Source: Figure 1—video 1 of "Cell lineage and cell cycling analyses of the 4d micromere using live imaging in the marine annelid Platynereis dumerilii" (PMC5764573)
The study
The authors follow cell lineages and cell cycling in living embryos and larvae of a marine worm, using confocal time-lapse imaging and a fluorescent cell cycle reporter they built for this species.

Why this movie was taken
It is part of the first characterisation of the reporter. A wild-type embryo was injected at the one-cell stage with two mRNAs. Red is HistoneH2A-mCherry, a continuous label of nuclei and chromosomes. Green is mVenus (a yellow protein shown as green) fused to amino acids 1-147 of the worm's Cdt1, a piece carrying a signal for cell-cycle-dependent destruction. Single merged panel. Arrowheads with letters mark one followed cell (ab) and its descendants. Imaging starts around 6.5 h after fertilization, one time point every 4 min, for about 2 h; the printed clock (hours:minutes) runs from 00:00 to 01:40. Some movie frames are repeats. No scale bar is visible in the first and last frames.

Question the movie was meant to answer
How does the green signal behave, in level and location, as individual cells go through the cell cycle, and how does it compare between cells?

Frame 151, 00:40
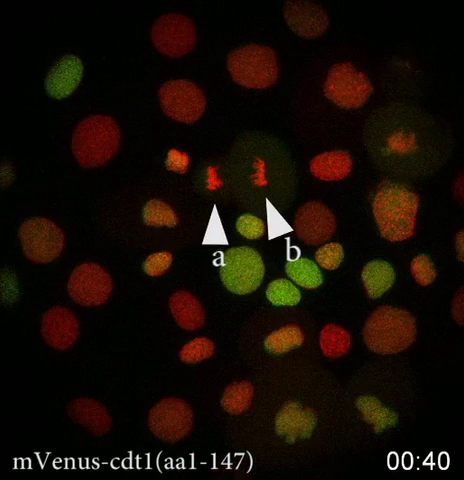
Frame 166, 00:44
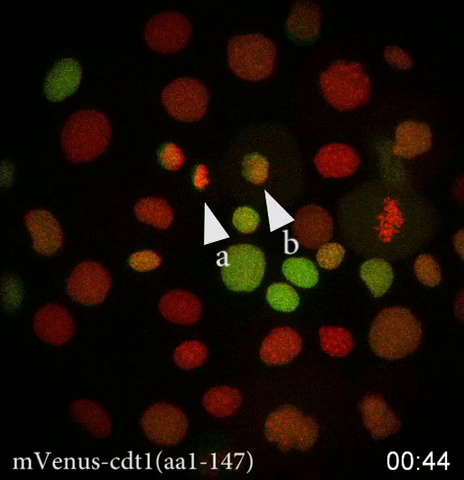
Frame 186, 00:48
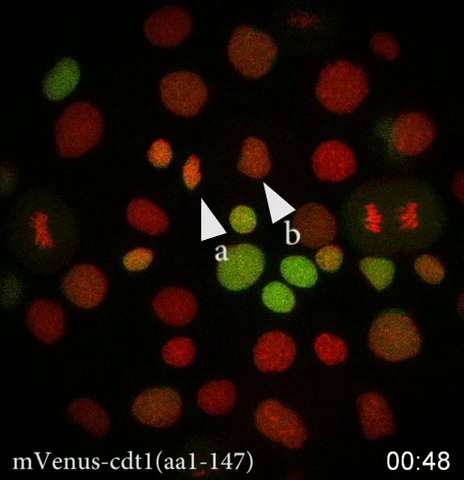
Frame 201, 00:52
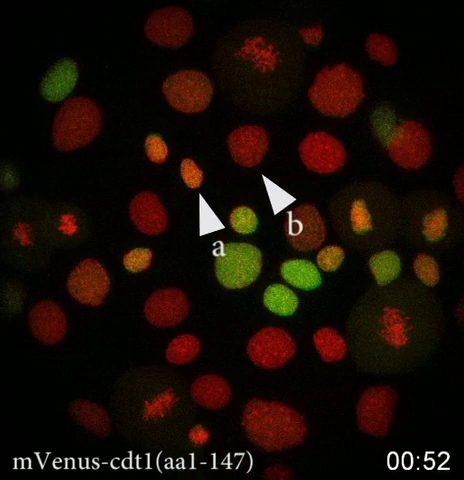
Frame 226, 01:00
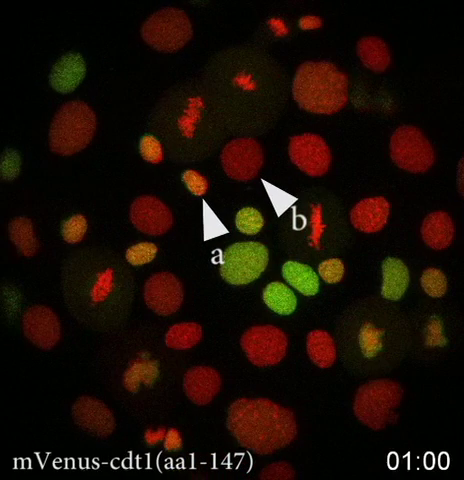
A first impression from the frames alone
The small sister keeps its reporter for an hour while the large sister completes a full cycle. Seen: ab divides unequally at about 00:40. b clears most mVenus by 00:52, regains it and separates its chromatids by 01:36. a holds mVenus to 01:40 without dividing, and several other small daughters also retain signal longer than their large sisters. Inference: unequal cleavage may allocate a regulator of S-phase entry, or nuclear and cell size may set G1 length. Slower nuclear rebuilding in some small daughters explains only the first minutes.

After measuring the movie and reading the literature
Small sister lingers while large sister divides again
In one worm embryo, the small daughter of an unequal division kept a cell-cycle reporter for at least an hour while its larger sister lost it within minutes and divided again; the authors already publish this pair, and although 6 of 7 clearly unequal pairs we measured behaved alike, size itself did not predict which cells would.

What cannot be said comes first. No S-phase marker, cell volume, perturbation or second embryo is available for these sister pairs, so neither a longer G1 nor unequal allocation of a regulator is tested. The quantitative size test came out against the size idea: across ten pairs, how unequal the nuclei were did not predict how different the reporter was (rho 0.27, p = 0.45), and size predicted nothing within small or within large daughters. With ten pairs this is a low-power result.

The observation itself is real. The movie has 26 time points, each repeated 15 times. Cell ab divides unequally at 00:40. In large b, nuclear mVenus falls from 64 to 13 (8-bit) by 52 min, reaches baseline at 60 min, returns to 21 by 84 min, and two daughters are present at 96 min. In small a it stays at 48-64 from 48 to 92 min with no division by 100 min, while the nucleus stays small. A late fall also occurs in always-green nuclei.

Of ten usable pairs, seven have an early nuclear area ratio of at least 1.5. In six of these seven the small daughter kept mVenus and the large one cleared it; four of those six large daughters entered mitosis again in view. The exception, P11, is the most unequal of all, and both daughters cleared. Of the three nearly equal pairs, two cleared in both daughters and one kept mVenus in both. Different cut-offs, baselines and the green-only file of the same embryo leave this unchanged.

Elsewhere, large 4D stays strongly positive, and small 5ml and 6ml look red-only within 10-20 min while their larger sisters are greener. Small pPGCs do retain the reporter, as do ciliated cells that take up no EdU. Retention therefore follows cell identity better than size. The favoured, inferred explanation is a lineage programme in which some unequal divisions also separate a fast-cycling cell from one that is slow or leaving the cycle. I did not name these lineages; early exit of apical and prototroch cells near this stage is published.

Retention is not proof of G1: 51 of 58 EdU-positive cells carried mVenus, and the paper labels a 'G1' in Figure 1B but 'G1/S' in the text. In C. elegans, sister asynchrony was attributed to S or G2 phase.

The paper prints this exact pair and timing in Figure 1B and its text. What is left is a six-of-seven tally in one embryo without a graded size effect: a small addition, worth checking with EdU or PCNA and 3D volumes.

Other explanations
1. Size alone (cell, nucleus or nuclear:cytoplasmic ratio) sets G1 length: about 10%. For: 6 of 7 unequal pairs; pooled rho -0.52 to -0.59; size affects cycle time in C. elegans. Against: P11, P4, 5ml/6ml, large green nuclei, and no relation between inequality and reporter difference (rho 0.22-0.27). Nuclear area may also follow from cycle progress.

2. Unequal partition of an S-phase regulator: about 10% as a specific claim; could underlie the lineage account. Untestable here, nothing imaged.

3. Small cells have left the cycle (G0) rather than having a long G1: about 35% for at least some, overlapping with the best explanation. For: retention without EdU uptake is shown for ciliated cells and retention in quiescent pPGCs. Limit: follow-up is only 32-88 min.

4. Small cells are in slow S phase: about 20%, also overlapping. For: EdU-positive, mVenus-positive cells are common; C. elegans sister asynchrony was attributed to S or G2, not G1. No EdU on these cells.

5. Artefact (focus, bleaching, concentration, bleed-through, slow nuclear rebuilding): under 5%. Cut-off and baseline changes and the green-only file leave the split intact. Slow decondensation of a explains only the first minutes.

6. Reporter fails to clear in normally cycling small cells: about 5%; 0 of 6 retaining small daughters divided in view.

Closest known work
Nearest: PMC5764573 (opened; the source). Same pair, timing and reading. Left as new: only the tally of 6 of 7 clearly unequal pairs in one embryo, plus the finding that size does not predict it quantitatively.

PMC6805352 (opened, passages): same species and stage; invariant lineages, prototroch last divisions about 6.5-8.5 hpf, apical cells about 9-10 hpf. No Cdt1 reporter or size-retention analysis in the passages read.

PMC4309120 (opened, passages): C. elegans cycle time scales with cell volume in some lineages and barely in others. Same idea of lineage-gated size dependence; total cycle time, different animal.

PMC7972452 (opened, passages): equalising AB and P1 in C. elegans reduces asynchrony; has the intervention missing here.

PMC9641140 (opened, passages): C. elegans FUCCI; long CDT-1 signal predicts exit; sister asynchrony mainly S phase, no detectable G1.

Seen as search results only: PMC5319837, PMC3131289, PMC5725810.

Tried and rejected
First tracking of a and b used wrong display offsets and locked onto an always-green nucleus; redone. The rho of -0.73 mixed censoring times and one bad area; replaced by fixed-lag tests. A check's correlations failed on one missing point and were rerun. P11's ratio is 1.80 averaged over 4-8 min and 2.55 at 4 min; P4's is 1.38 and 1.22; neither outcome changes. P10 rejected for segmentation. Video 2 not counted as a repeat. Video 3 shares one channel between mVenus and membrane EGFP at 10-min steps. Of Figure 3-video 1 only the title/annotation part was seen. Figure 5-video 1 gave no resolvable pair. Literature searches were limited and use title/abstract words, so absence there is weak evidence.

